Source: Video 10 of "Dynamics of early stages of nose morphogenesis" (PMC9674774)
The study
The author films living chicken embryos by time-lapse microscopy to ask where the tissue that makes the nose comes from, and how it moves and deforms relative to the tissues of the eye and mouth. For early stages such as this one, embryos are removed from the egg, rinsed and filmed in a flat Petri dish.

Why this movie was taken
It looks at the underside of the head at about the stage of eye stalk extension (around HH11-12), well before a nasal pit exists. The embryo is untreated and unstained: white light only, no fluorescence, with a double slit to enhance contrast, so grey levels show relief and tissue texture, not a marker. Two panels, both ventral views: magnification 5X on the left (scale bar 250 µm) and 10X on the right (scale bar 125 µm). The movie covers about 8 h; the frame interval is not stated. Labels (including "Eye capsule" and "Mouth") and dashed lines on the closing frames were added by the author.

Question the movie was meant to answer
How does the tissue between the eye and mouth territories change in shape and position over this period, and is any distinct structure visible there?

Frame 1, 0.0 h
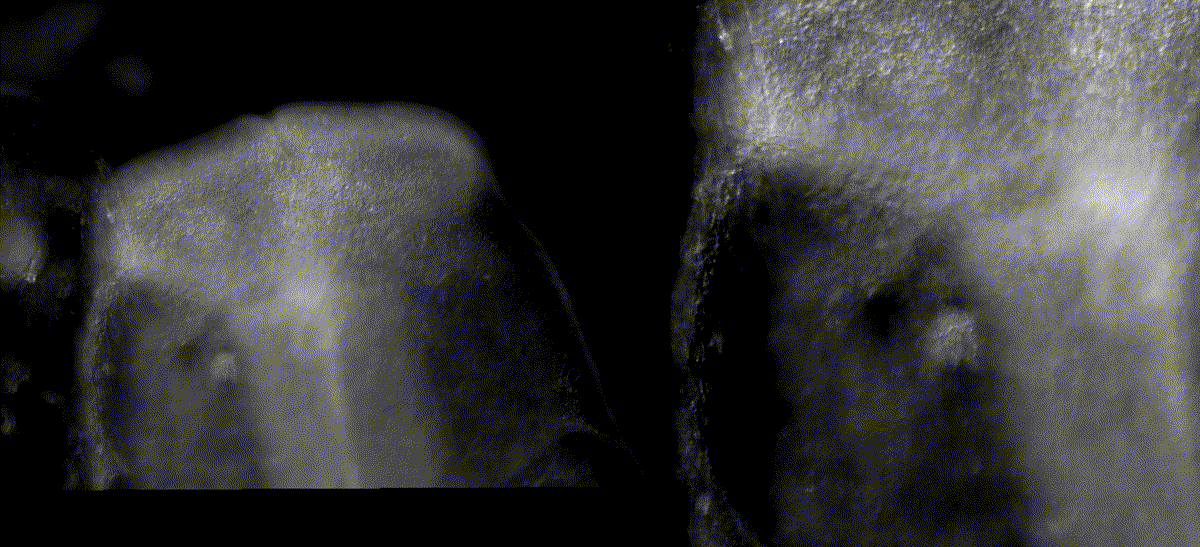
The head of this early chick is a set of coupled sheets. The neural tube's front end, the forebrain, balloons sideways into two optic vesicles, which will narrow at the base into eye stalks. Surface ectoderm covers the brain, with loose mesenchyme filling in where the two separate. Behind and below lies the blind front end of the foregut, where ectoderm and endoderm meet to form the future mouth. In other work, olfactory placode precursors have been traced to ectoderm at the anterior neural border, close to lens precursors, and they thicken and sink into a pit only later. The movie asks whether the tissue between the eye and mouth territories is already being moved, stretched or folded into something recognisable.

At the start, the forebrain and optic vesicles form one broad, finely granular expansion across the front of the head. A small notch near the anterior midline is possibly the remnant of the closing neuropore. Behind the expansion, the head narrows to a pale axial band, probably neural tube with foregut and notochord superimposed. The eye–trunk angle is sharp on one flank, where a thin tissue margin continues backward. I see no nasal pit or clearly bounded nasal territory. The small rounded clump beside the axis cannot be identified from relief alone.

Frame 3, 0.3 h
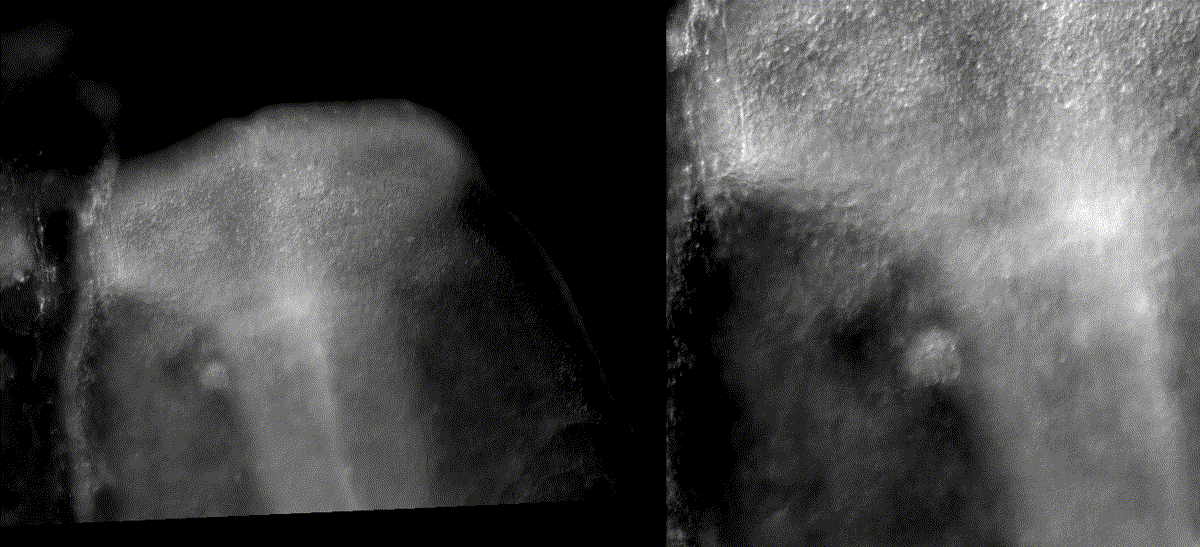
The head is essentially unchanged over these first twenty minutes, and the surface ectoderm on its flank only becomes easier to read. Fine, straight lines run along the vesicle's side into the angle where the vesicle meets the trunk, with faint oblique creases leading from the angle toward the midline. The lines were already faintly present at the start, and brightness rises by about a third, so they are not evidence that a fold is forming now. Straight, parallel lines like these could mean surface ectoderm under tension, or the edges of membranes attached to the flank; relief alone cannot tell which. The thin margin beside the trunk also straightens a little, as an explant settling in its dish might do.

The anterior midline notch looks shallower from one frame to the next, which would fit neuropore closure but is too slight to be sure. The rounded clump keeps its place, about 175 µm from the axis. No nasal structure is distinguishable between the eye and mouth territories.

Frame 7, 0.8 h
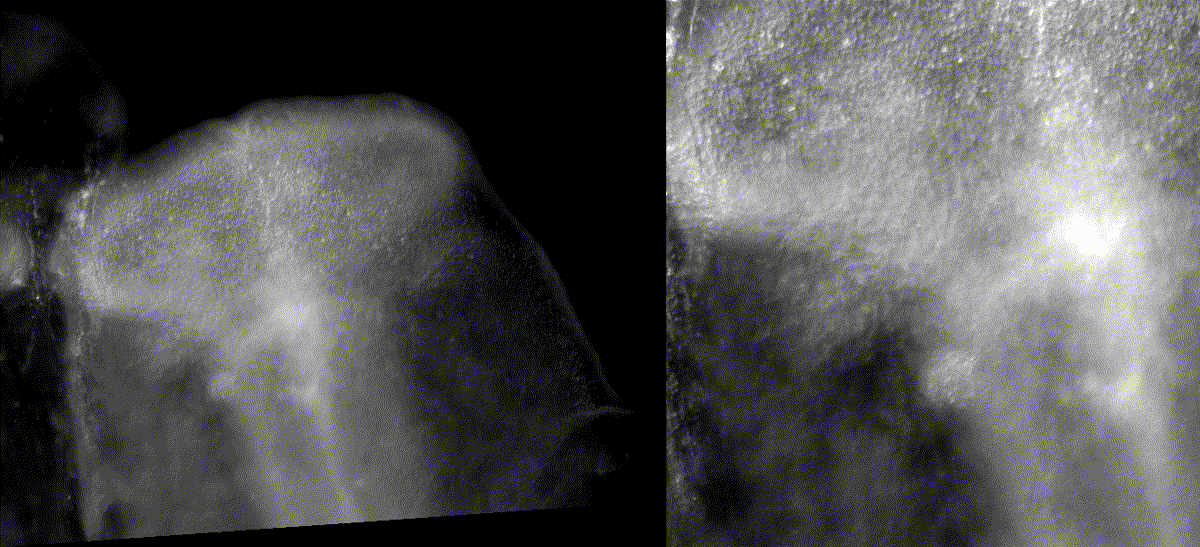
The head is spreading sideways rather than pinching in at the base of the vesicle. The eye–trunk angle moves outward and backward step by step, widening its gap from the rounded clump by roughly a tenth, while the flank margin straightens along the trunk. Part of that gap belongs to the clump, which itself moves toward the axis, from about 175 to 150 µm. Vesicle expansion would push the angle outward, but the explant flattening onto the dish could do the same.

At the midline, the tissue behind the forebrain brightens, and a second bright patch emerges on the axial strip at about the clump's level. Together with the clump it outlines a shallow arch, probably the blind front of the foregut meeting ectoderm near the future mouth, though a tilt or focus change could also bring it out, and overall brightness is still rising. A fine crease now runs back from the anterior notch, so the notch has not clearly closed. The tissue between eye and mouth stays granular and continuous, with no distinct nasal structure.

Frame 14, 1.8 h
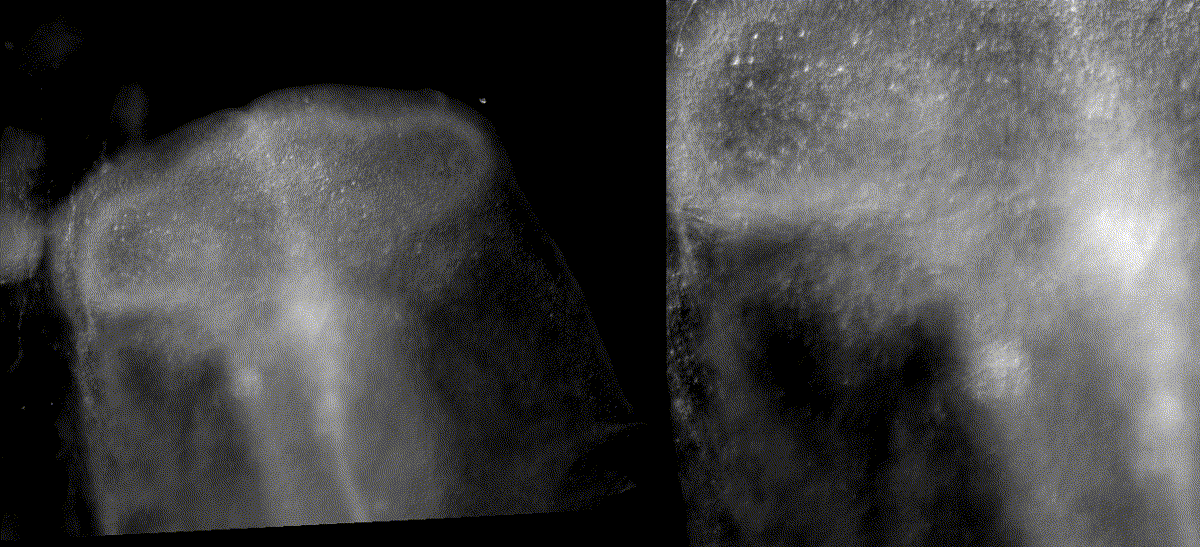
The optic vesicles are separating visibly from the rest of the head as rounded chambers. On both sides a pale rim now closes around a darker centre, gradually over the hour, and the vesicle's posterior border sharpens into a straight pale band. The rim is probably the neuroepithelial wall seen edge-on around its lumen. The far vesicle also reaches further outward, which supports real expansion, though flattening and a focus shift may contribute. Small bright round bodies become more conspicuous over one vesicle; they could be rounded or shed surface cells.

At the midline, the shallow arch fades. The second bright patch elongates and slips backward along the axis, while the clump becomes rounder and better defined, so the two no longer match in level. My reading of them as the two sides of the foregut's blind front now looks doubtful. Between vesicle and axis, the granular tissue remains continuous as the darker region behind it deepens, and no distinct nasal structure has appeared.

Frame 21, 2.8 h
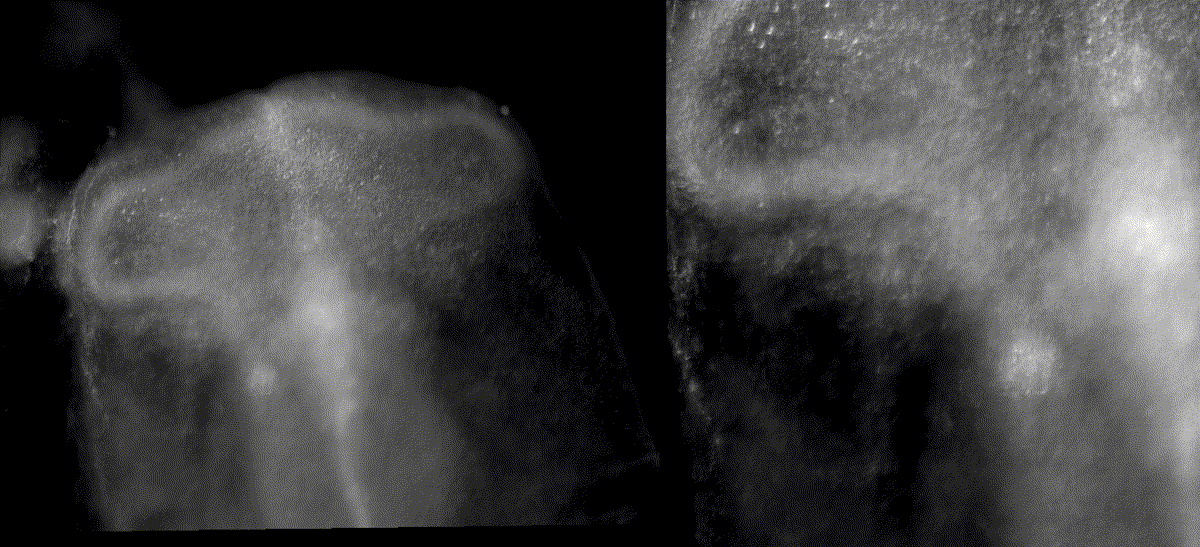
The optic vesicles keep swelling outward as distinct chambers, while their hind walls move away from the axial tissues. The span between the two vesicle rims grows by roughly a tenth over the hour. The near vesicle's posterior outer corner turns into a smooth curve as its rim sharpens, as expected if a pressurised neuroepithelial sac is rounding up. Its hind border also gains distance from the clump, mostly forward and outward, so the earlier backward drift of the eye–trunk angle has not continued. Flattening on the dish could add width, but explains the rounding less well.

Behind the hind border, a darker groove comes and goes in strength, with a granular, obliquely streaked fringe behind it reaching toward the axis. The streaks could be mesenchyme, perhaps including neural crest, or ectoderm stretched between the separating eye and midline; relief cannot tell which. The second bright patch blurs into the axial strip, making a separate organ there less likely. No bounded nasal structure is visible.

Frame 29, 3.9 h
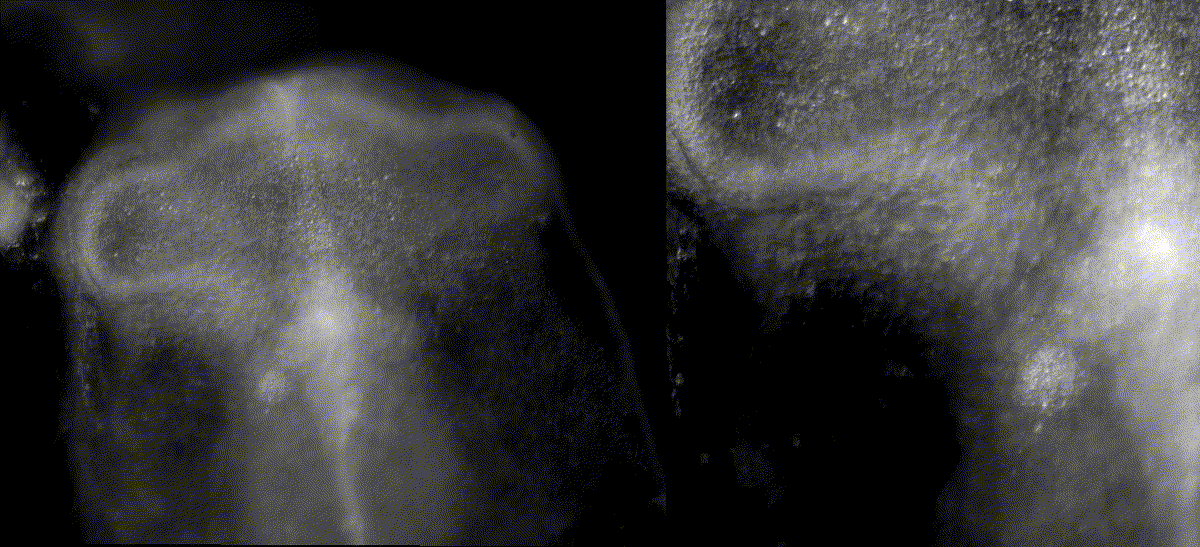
The tissue between eye and midline is becoming a distinct sheet or band, while the sideways spread of the optic vesicles slows. The oblique fringe behind the near vesicle gradually fills in as a continuous, cobbled band running from the vesicle's hind wall toward the axis, with a sharper rear edge against the darkening region behind. The groove I placed along the hind wall has therefore not persisted as a boundary. Mesenchyme gathering there or ectoderm being stretched and folded could make such a band. Its texture sharpens abruptly at about 3.6 h together with that over the forebrain and clump, though, so a focal plane nearer the ventral surface contributes.

The span across the vesicles grows by only about a twentieth, half as much as in the previous hour. The front margin begins to dip where forebrain meets vesicle, on the near side to about 30 µm, a first hint of a stalk-like outline, without any narrowing of the vesicle itself. The outer layer around the near vesicle, probably surface ectoderm, looks smoother, and a thin dark line now separates it from the neuroepithelial rim at the posterior outer corner. The clump resolves into bright granules, suggesting a cell cluster, and lies about 120 µm from the axis, little changed. The band lies in the territory of interest, but no pit or closed outline identifies it as nasal.

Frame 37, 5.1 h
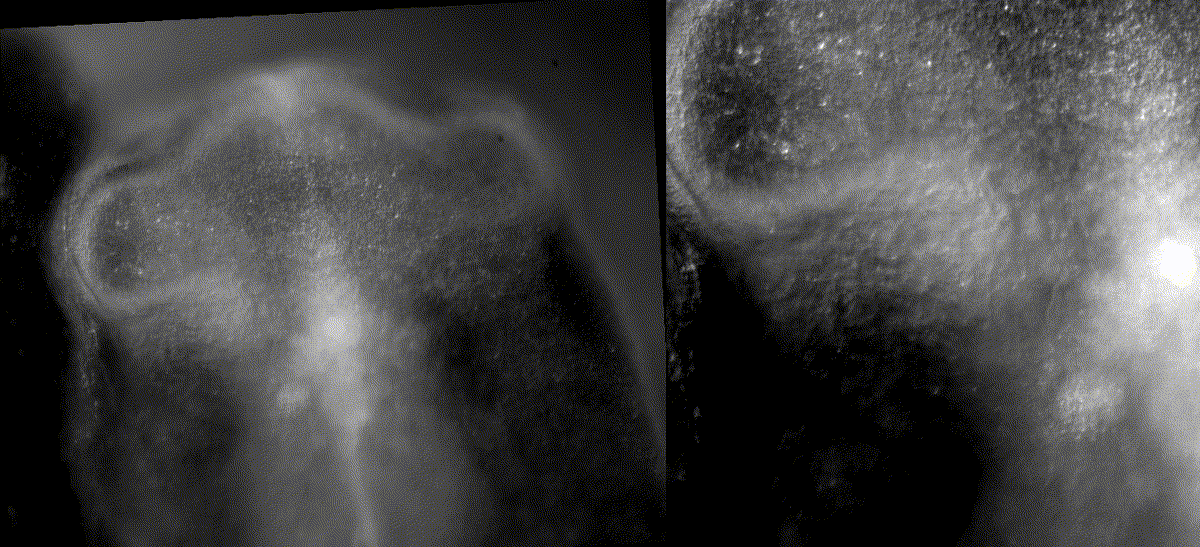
The optic vesicles are taking on a shouldered, stalk-like outline while their sideways spread nearly ends: the span between their outer walls grows only about 3%, and the dip in the front margin between forebrain and vesicle deepens on both sides by roughly 10 µm. Behind the near vesicle, the hind wall tilts because its outer part shifts backward while the part near the base stays put. The base is not pinching in. The near vesicle's front-to-back depth increases by about a tenth, to roughly 205 µm, and somewhat more at its outer end than at its base. An outer chamber swelling faster than its base would explain the shape better than constriction at the neck.

Lateral to the vesicle, a dark line increasingly separates the neuroepithelial rim from the outer layer, probably surface ectoderm; brighter illumination of the surroundings also makes this layer easier to see.

The cobbled band between eye and midline fills the recess behind the near vesicle's base and becomes a smoother pad with a rounded medial end, edged by fine curved creases. A short, faint lengthwise crease shows between the pad and the axis. Mesenchyme accumulating beneath ectoderm, or ectoderm buckling, could explain the pad. It is the most distinct structure so far, but its nasal identity is unproven. The clump moves nearer the axis, from about 120 to 95 µm, and blurs, partly from focus.

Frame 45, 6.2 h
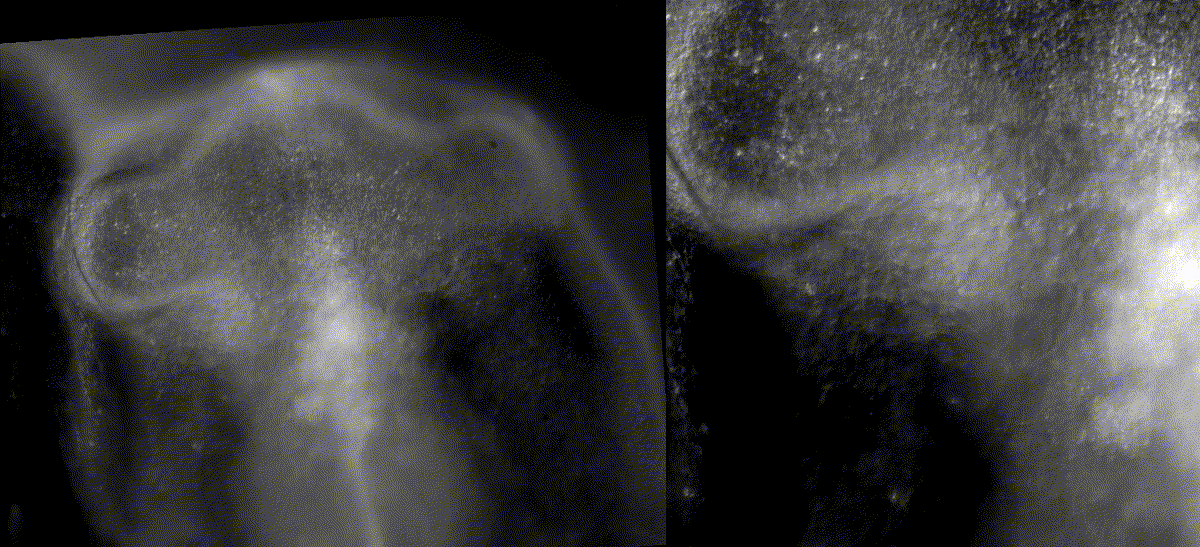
The optic vesicles hold their size while the shoulders between them and the forebrain become more pronounced, so the early stalk shape strengthens without the base narrowing. The front dip beside the far vesicle deepens by about 15 to 20 µm, and the near vesicle's front margin bends slightly more sharply. Its hind wall changes from nearly straight to a shallow S. The near vesicle stays roughly 205 µm deep from front to back, so growth of the forebrain and vesicle around the junction fits better than constriction. The overlying outer layer, probably surface ectoderm, does not follow: it bridges the front dips as a smooth contour, leaving a widening dark space over the neuroepithelium. In another embryo of the same study the outer layer bridges similar dips on both sides, so the bridging is probably normal. At the near vesicle's front corner the layer looks drawn taut, which might instead reflect drag from attached membranes.

The pad loses brightness laterally as a groove reopens along the hind wall, leaving it concentrated near the vesicle base. Its smooth outline is therefore less stable than I suggested. Medial to it, the fine lengthwise crease becomes clearly traceable beside the axis from about 5.6 h. The granular fringe behind the far vesicle, present since the first hour, stands out more and may be a bilateral counterpart of the pad. The clump approaches steadily, from about 95 to 65 µm from the axis. No nasal pit is visible.

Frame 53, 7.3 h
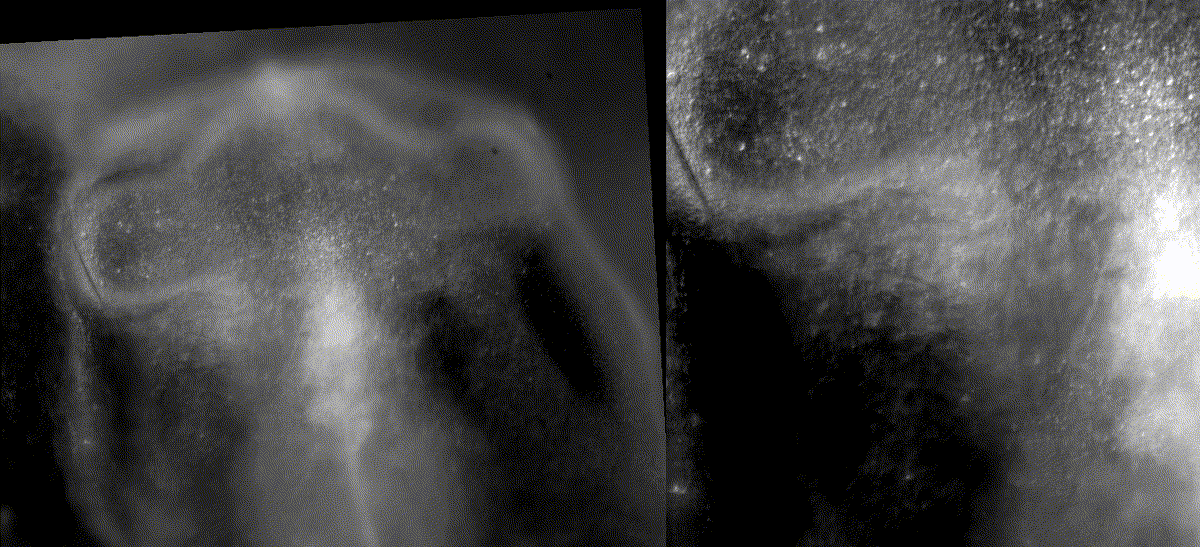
The optic vesicles have stopped growing and, if anything, shrink slightly, while the tissue between eye and midline keeps reorganising. The near vesicle's front-to-back depth falls by about 6% and the span between the outer walls by about 3%, and the front dips deepen no further. Stalk shaping has therefore stalled; whether this is a pause, a small tilt or failing growth in the dish is unclear. At the vesicle's posterior outer corner, the dark line straightens into a chord, supporting a fold or cleft under tension between neuroepithelium and its outer cover.

The pad loses its smooth surface and becomes streaked. Arched creases continue the line of the hind wall around its medial end. The lengthwise crease beside the axis, followed since 5.6 h, sharpens into a continuous line about 100 µm long and lies closer to the axis. Ectoderm buckling over a narrowing space would fit, as would aligned mesenchyme. The clump closes to about 40 µm from the midline and joins the brightening axial tissue. Behind the far vesicle, a dark elongated recess between the granular tissue and the flank cover lengthens steadily, from about 200 to 280 µm. The granular tissue beside it brightens meanwhile, so the recess is not just dimming; a space opening beneath the ectoderm would fit. No nasal pit is visible.

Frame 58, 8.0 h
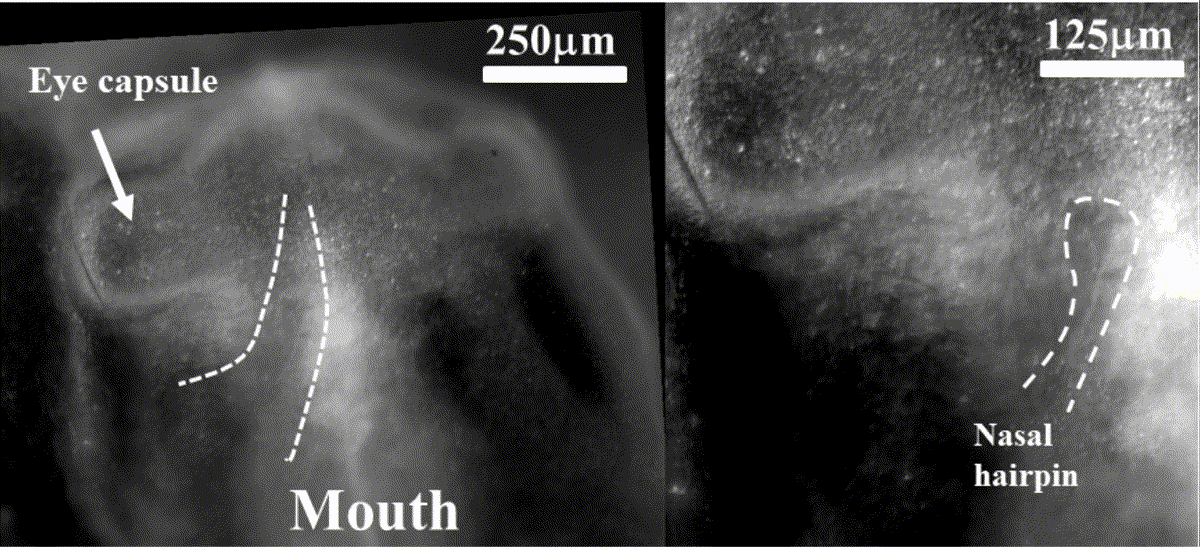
The head provides no new biological information over this last interval. The picture is the one already reached at 7.3 h, held while the author's labels are added, so it cannot show whether growth or folding continued.

In the close-up, the author's outline places the "nasal hairpin" in the narrow strip between the pad's medial end and the bright axial tissue, with the lengthwise crease running inside it. I had favoured the pad as the most distinct structure; the proposed nasal structure lies medial to it. The loop closes toward the forebrain around a darker patch, is roughly 60 µm across, and its limbs run back toward the mouth territory. In the wider view the limbs do not coincide with this loop: they stay open, continue about 170 µm further forward, and the lateral limb sweeps out behind the pad. The close-up appears to be an enlargement of the wider view, so it adds no independent evidence.

A fold of tissue turned between the eye and the axis would fit this shape, with tension or buckling as a probable cause. In marker studies at HH10–11, the median ectoderm here holds the pituitary placode with olfactory cells on either side (PMC4330794), so a crease this near the axis could border either. The relief shows only faint creases and a dark patch, without a pit, so nasal fate rests on the author's interpretation and would need cell tracing or placode markers.

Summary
In the early chick head, the forebrain extends two optic vesicles beneath surface ectoderm, with loose mesenchyme in the remaining spaces. At 0–0.8 h they form one broad granular expansion. From 0.8 to 2.8 h each vesicle becomes a rounded chamber with a pale, probably neuroepithelial, rim, and the span across the pair grows by nearly a tenth per hour; afterwards spreading slows and ends by about 5–6 h. Lumen pressure and wall growth are plausible drivers, although flattening in the dish may add width. From about 3–4 h the front margins dip between forebrain and vesicles, deepening until about 6 h, and the near vesicle's hind wall becomes S-shaped. This resembles early stalk formation, but the near vesicle's base does not narrow; the whole vesicle deepens by about a tenth between 3.9 and 5.1 h, then shrinks slightly after 6.2 h.

Between eye and axis, an oblique fringe (2.8 h) fills into a cobbled band (3.9 h), then a smoother pad (5.1 h), and becomes streaked with arched creases by 7.3 h. Gathering mesenchyme or buckling ectoderm could explain this; relief cannot separate them, and a refocus at 3.6 h exaggerates the band's texture. After 7.3 h the same picture is held, so the movie says nothing about later growth.

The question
The movie answers partly. The tissue between eye and mouth clearly changes texture and shape: it is continuous and granular at 0.8 h, a band behind the vesicle at 3.9 h, a pad concentrated near the vesicle base at 6.2 h, and streaked at 7.3 h. The eye expands laterally beside it, but cell paths cannot be followed, so stretching, migration and folding remain unresolved.

A distinct structure is only weakly supported. A lengthwise crease beside the axis, traceable from about 5.6 h and about 100 µm long at 7.3 h, lies inside the author's "nasal hairpin", a narrow loop about 60 µm across, medial to the more conspicuous pad. The crease is visible, but without the outline I would not have recognised a hairpin, and the author's outlines in the two views do not coincide. No pit appears, and nasal fate is not shown; the pituitary placode lies close by at this stage (PMC4330794).

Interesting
1. The outer cover, probably surface ectoderm, separates from the near vesicle's wall along a dark line that straightens into a chord (3.9–7.3 h). This could be local detachment under tension. The optic vesicle induces the lens placode in this overlying ectoderm (in mouse, PMC3158764), so a gap might matter, or be a culture artefact. The line is clear; its nature is uncertain. Optical sections with membrane and laminin labels, plus laser cuts, would test it.

2. The granular clump travels from about 175 to 40 µm from the axis and joins it by 7.3 h. It pauses from 1.8 to 3.6 h, and its longest run, at over 20 µm per hour, follows once vesicle spreading has slowed, so spreading alone cannot explain it. The lengthwise crease drifts the same way, suggesting a medial tissue flow. I am sure of the approach, not of the clump's identity. Dye labelling and sectioning would help.

3. The stalk-like outline appears without the near vesicle's base narrowing (2.8–6.2 h). Forebrain and outer vesicle may simply outgrow the junction between them, rather than the neck constricting. I am moderately confident of the shape change, not the cause, and depth cannot be seen. Optical sections of the stalk, draining the lumen or inhibiting myosin would separate the possibilities.

